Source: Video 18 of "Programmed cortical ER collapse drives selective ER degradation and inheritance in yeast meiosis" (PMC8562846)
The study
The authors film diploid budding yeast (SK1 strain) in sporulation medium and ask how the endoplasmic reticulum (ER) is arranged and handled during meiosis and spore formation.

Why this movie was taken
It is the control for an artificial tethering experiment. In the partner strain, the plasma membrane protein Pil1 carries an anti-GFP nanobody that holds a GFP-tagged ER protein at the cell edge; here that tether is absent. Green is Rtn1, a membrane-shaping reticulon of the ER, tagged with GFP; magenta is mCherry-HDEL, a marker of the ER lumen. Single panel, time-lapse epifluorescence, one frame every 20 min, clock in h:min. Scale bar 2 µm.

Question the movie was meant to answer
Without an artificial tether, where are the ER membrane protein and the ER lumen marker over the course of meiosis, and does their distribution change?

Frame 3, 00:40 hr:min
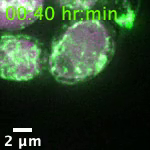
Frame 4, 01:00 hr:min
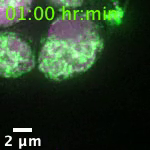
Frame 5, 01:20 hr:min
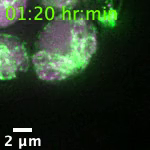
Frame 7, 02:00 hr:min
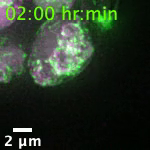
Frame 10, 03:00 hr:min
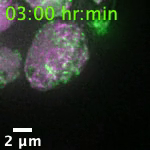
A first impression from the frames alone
Two adjacent cells enter ER collapse close together but reach lysis-like clearance about 6 h apart. Seen: the left neighbour has a mesh across its interior by 00:40-01:00, slightly before or with the central cell, and GFP-rimmed spores come into view in it around 06:40, close to the central cell. The central cell loses its edge GFP at 06:40-07:00, whereas the neighbour keeps edge GFP spots to about 12:20 and has lost them by 13:00. Inference: the interval from cortical ER collapse to mother-cell clearance is not fixed (about 6 h against about 12 h). Vacuolar lysis may therefore need a separate cue, such as spore wall maturity, spore number or vacuole state, rather than following a clock started at meiosis II. The notes compare clearance with compaction but do not make this earlier comparison.

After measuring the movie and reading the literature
Neighbouring yeast lose leftover membrane hours apart
In one movie, two touching yeast cells rearranged their internal membranes at about the same time, yet one lost its leftover edge membrane roughly six hours later and the other roughly twelve; the cause was not tested.

Two things could not be shown. There is no vacuole marker here, so lysis in the slow cell is inferred. Whether a separate cue sets its timing is untested.

When yeast make spores, most of the mother cell's endoplasmic reticulum (ER) leaves the cell edge and enters the spores. Patches left behind are destroyed hours later, when the mother's vacuole bursts. The first reader noticed two touching cells that collapse their ER together but lose edge ER about six hours apart.

The timings hold, for one pair of cells in one movie. The left cell is always cut by the border but can be followed without a jump. Both collapse by about 01:20, although early frames jitter and the neighbour's edge signal rebounds briefly at 03:20. The central cell's edge signal drops at 06:40-07:00, from 22% of positions to 3%. The neighbour's goes from 15% to none at 12:40-13:00, and its bright rim pixels go from 39 to 0. Sharpness next door is unchanged, though the neighbour's own focus was not measured. The intervals are about 5 h 40 min and 12 h.

In the central cell, vacuole opening is well supported: its red-rich lumen gains green at that frame (ratio 1.49 to 1.08), although the ratio later climbs again. The authors found edge loss and lysis coincident in 100 cells, and V10 shows both. In the neighbour the same test shows no clear step, and its edge share had touched 2-3% at earlier times. Earlier lysis with surviving spots therefore remains possible.

Edge clearance is not the abrupt shrinkage of the ascus, which follows at 11:20 in the central cell and perhaps at 20:00, the last frame, in the neighbour. In two V10 cells shrinkage follows clearance by about 4 h and 9.5 h, judged by eye.

Other movies do not repeat the large gap: 0 of 5. In V7, three of three touching cells clear about 6.3-7.7 h after anaphase II. V11's main cell takes about 6.5 h if its collapse is at 5:00. The neighbour is an outlier, and a sluggish or stressed cell would look the same. Spore number, wall state and vacuole size cannot be read.

The paper reports edge loss at lysis, but the figures opened (2, 4, S1, S2, S4) do not plot the interval. Abrupt clearance at lysis hours after meiosis, and vacuole rupture with ascus compaction during spore maturation, are established. What remains new is one unreported slow neighbour. Many whole cells with a vacuole marker would be needed to learn more.

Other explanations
1. The neighbour lysed earlier and some spots escaped digestion until 13:00. About 18%. For: no mixing step, low edge share earlier, partial view. Against: spots vanish within one frame; n = 100 coincidence in the paper.
2. A generally slow or stressed cell, all late steps delayed. About 40% as the cause of the delay, compatible with the main explanation. For: the other late change is late too; 0 of 3 V7 cells are this slow. Against: its collapse was not late. Health and spore number cannot be read at the border.
3. Cell swap. About 2%. Against: continuous tracking.
4. Local focus change removing the spots at 13:00. About 8%. For: only the central cell's focus was measured. Against: that focus is unchanged and the loss lasts.
5. Collapse misread from a grazing view, so the interval is shorter. About 12%. For: frame jitter and the rebound to 0.32 at 03:20. Against: interior mesh with a sparse edge by 01:20-01:40. This would shorten the 12 h by at most about 2 h.

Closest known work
Nearest opened: PMC8562846 (source, by passages and figures): edge ER cleared at vacuole lysis. What is left as new is only the per-cell interval in one neighbour pair.
PMC6711709 (King 2019; opened by passages): excluded nucleoporins vanish abruptly several hours after meiosis, with vacuolar lysis (n = 141). The passages read give timing relative to lysis, not the spread from meiosis II to lysis.
PMC10890087 (review; opened by passages): mother vacuole rupture during spore maturation and compaction of the ascus.
PMC6993124 (review; opened by passages): programmed vacuolar rupture as mother-cell death. It cites Eastwood and Meneghini 2015, whose title, 'Developmental Coordination of Gamete Differentiation with Programmed Cell Death in Sporulating Yeast', already points to the proposed coupling; that paper was not found in search and not read.
PMC5100854 (not opened; search abstract): asynchronous entry linked to IME1, not late lysis.

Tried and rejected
Threshold-watershed segmentation merged the cells and was dropped. A polar outline with manual centres replaced it; it drifts on the central cell after about 17:00, and on that cell its edge share rises again after 11:20 because spore rims reach the edge. Lumen mixing as a lysis test: positive in the central cell, no clear step in the neighbour. V16 not scorable (Scs2 not retained). V19 neighbour keeps tethered edge GFP to 20:00, stage unknown. Positive control in V7: right cell 51 to 6 bright pixels at 07:50-08:00, large cell 88 to 41 at 09:10-09:20; neither reaches zero because spore rims enter the box, and the third cell was timed by eye. The upper cells of the main movie, under the clock text, were not scored for edge loss.

